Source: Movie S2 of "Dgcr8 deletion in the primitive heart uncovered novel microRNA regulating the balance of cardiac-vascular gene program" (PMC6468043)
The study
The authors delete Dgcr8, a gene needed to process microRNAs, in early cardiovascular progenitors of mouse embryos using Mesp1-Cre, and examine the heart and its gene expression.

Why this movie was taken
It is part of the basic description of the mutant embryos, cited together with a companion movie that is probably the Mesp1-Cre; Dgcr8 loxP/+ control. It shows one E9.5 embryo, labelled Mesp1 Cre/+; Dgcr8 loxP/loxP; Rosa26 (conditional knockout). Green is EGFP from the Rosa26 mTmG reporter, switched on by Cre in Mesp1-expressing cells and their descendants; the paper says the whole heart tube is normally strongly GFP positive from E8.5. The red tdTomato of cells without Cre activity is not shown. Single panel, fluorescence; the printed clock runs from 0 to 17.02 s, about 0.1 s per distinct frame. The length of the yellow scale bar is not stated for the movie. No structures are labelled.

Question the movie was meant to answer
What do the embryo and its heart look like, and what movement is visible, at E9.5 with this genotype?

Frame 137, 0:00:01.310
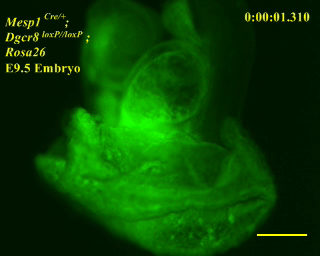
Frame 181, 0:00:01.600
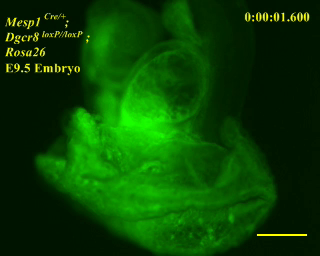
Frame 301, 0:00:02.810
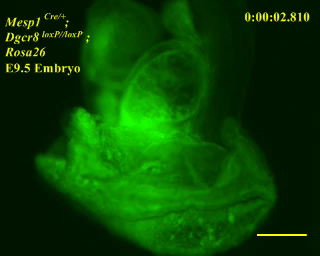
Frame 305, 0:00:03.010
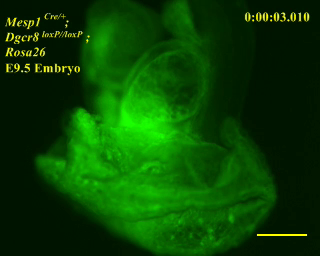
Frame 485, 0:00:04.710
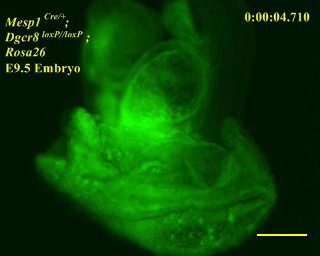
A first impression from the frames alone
Only one side of the distended chamber clearly moves at each beat. In all nine beats the inner wall facing the head draws away from the outer layer. The far wall shows little or no inward movement, and the chamber keeps its ballooned outline. Embryonic myocardium normally narrows the lumen from several sides, as the companion control does. The far wall may lack working muscle, muscle may be confined to the tissue near the bright base, or most of the sac may be passive and tugged from there. A heart made of excitable but regionally non-contractile wall would be a more specific defect than general weakness. Viewing angle could also hide far-side movement.

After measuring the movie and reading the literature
Mutant heart beats unevenly, but not one-sidedly
In the one filmed microRNA-deficient mouse heart, the wall facing the head moves most, but tissue just inside the opposite side also moves inward in 9 of 9 beats in its best-measured part, so the movie does not show that one side of the chamber lacks working muscle.

What could not be tested comes first: there is one mutant embryo from one angle, with no muscle stain in the same heart, so active contraction of any patch of wall cannot be proved or excluded.

The ballooned heart beats nine times, and the most obvious motion is what the first reader saw: the thin inner wall facing the head pulls away from a still outer layer. Static regions do not drift with the beat.

Measured around the outline, motion is uneven but not one-sided. Head-facing inner wall moves inward 0.8-1.6 px in 9/9 beats. The far rim is nearly still, but tissue just inside it moves inward 0.83 px in 9/9 beats at 0-30 degrees, 0.50 px in 8/9 at 330-360 and 0.44 px in 6/9 at 30-60, counting only beats beyond every diastole-diastole comparison. Yolk-sac side tissue moves 0.4-0.6 px in 9/9. An artificial motion of the head side alone leaked 0.01 px or less into the far windows, and brightness changes at most 0.04 px. Optical flow agrees for far inner tissue, but not separably from background for the far rim or two caudal points.

Some measurements speak the other way. Two outer sectors, at 90-120 and 300-330 degrees, moved outward by 0.24 and 0.11 px in 6/9 beats each. That could be a weak wall bulging, or a displaced overlying layer. The rim at 30-60 degrees moved both ways (4/9 each).

The control embryo is uneven too: one sector moves 0.1 px and its neighbour 0.5 px while others move 0.8-2.5 px (7 beats). A quiet arc is therefore not specific to the mutant, although the mutant's is wider. Poses differ between the two embryos.

The paper's cKO section shows troponin on both sides of the chamber, thin in places, and the text describes general weakness: thin walls, immature myofibrils and slow calcium decay. No regional motion is reported in the passages, figures or supplements examined.

Seen: inner and outer layers move differently, and far inner tissue moves inward. Inferred: that the far rim is a projection of overlying layers and that the whole thin wall contracts weakly (about 0.5). Graded weakness, a tethered far wall or a passive far wall remain possible. The nearest opened work, PMC7403774, describes region-specific pumping in the normal E9.25 heart. Only an uneven amplitude in one embryo is left as unreported.

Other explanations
1) Real graded weakness, stronger near the head (about 0.2). For: inner-tissue motion roughly twofold larger on the head side in this embryo; small outward motion in two outer sectors. Against: windows may mix depths; the control is uneven too.
2) Far wall held by pericardium, yolk sac or body, normal local activation (about 0.15). For: still rim, in-time inner motion. Against: no attachment seen.
3) Far wall passive or non-contractile, moved by the rest (about 0.15; the first reader's idea). For: still rim; slight outward motion (90-120 and 300-330 deg, 6/9 beats each); zero-lag timing does not exclude it. Against: far inner tissue moves toward the centre, opposite in x to the head wall, which simple dragging does not give, though emptying of the chamber could; cTnT on both sides in one section.
4) Drift, brightness or leakage artefact explaining the motion: rejected by a check.

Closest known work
Nearest: PMC6468043 (source, opened in passages): same mutant, dilated thin-walled heart with defective sarcomeres and calcium handling; no regional wall motion. PMC7403774 (opened in passages): 4D OCT of E9.25 wild-type mouse heart with region-specific pumping; compares regions along the tube, not opposite walls. PMC7712379 (opened in passages): review of OCT in mutant mouse hearts; no one-sided contraction in the passages read. PMC7677892 (search abstract only): pericardium limits wall motion in a four-chamber model. Five searches found no one-sided beat in a microRNA mutant. What is left as new is only the uneven amplitude in one embryo, not shown to be mutant-specific.

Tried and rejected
First injected-shift test failed (invalid logs, all -4.0); repaired in a check, and a check amplitudes not relied on. Per-angle ridge picking jumped between layers, so fixed windows were used. Control inner-window sectors 240-330 deg were unstable, so only its wall window is used. Drift, brightness and leakage tested and rejected. An earlier 'artefact' label was dropped because the projection effect itself is inferred, not shown; an earlier statement that all far sectors moved in 9/9 beats was narrowed by a check.

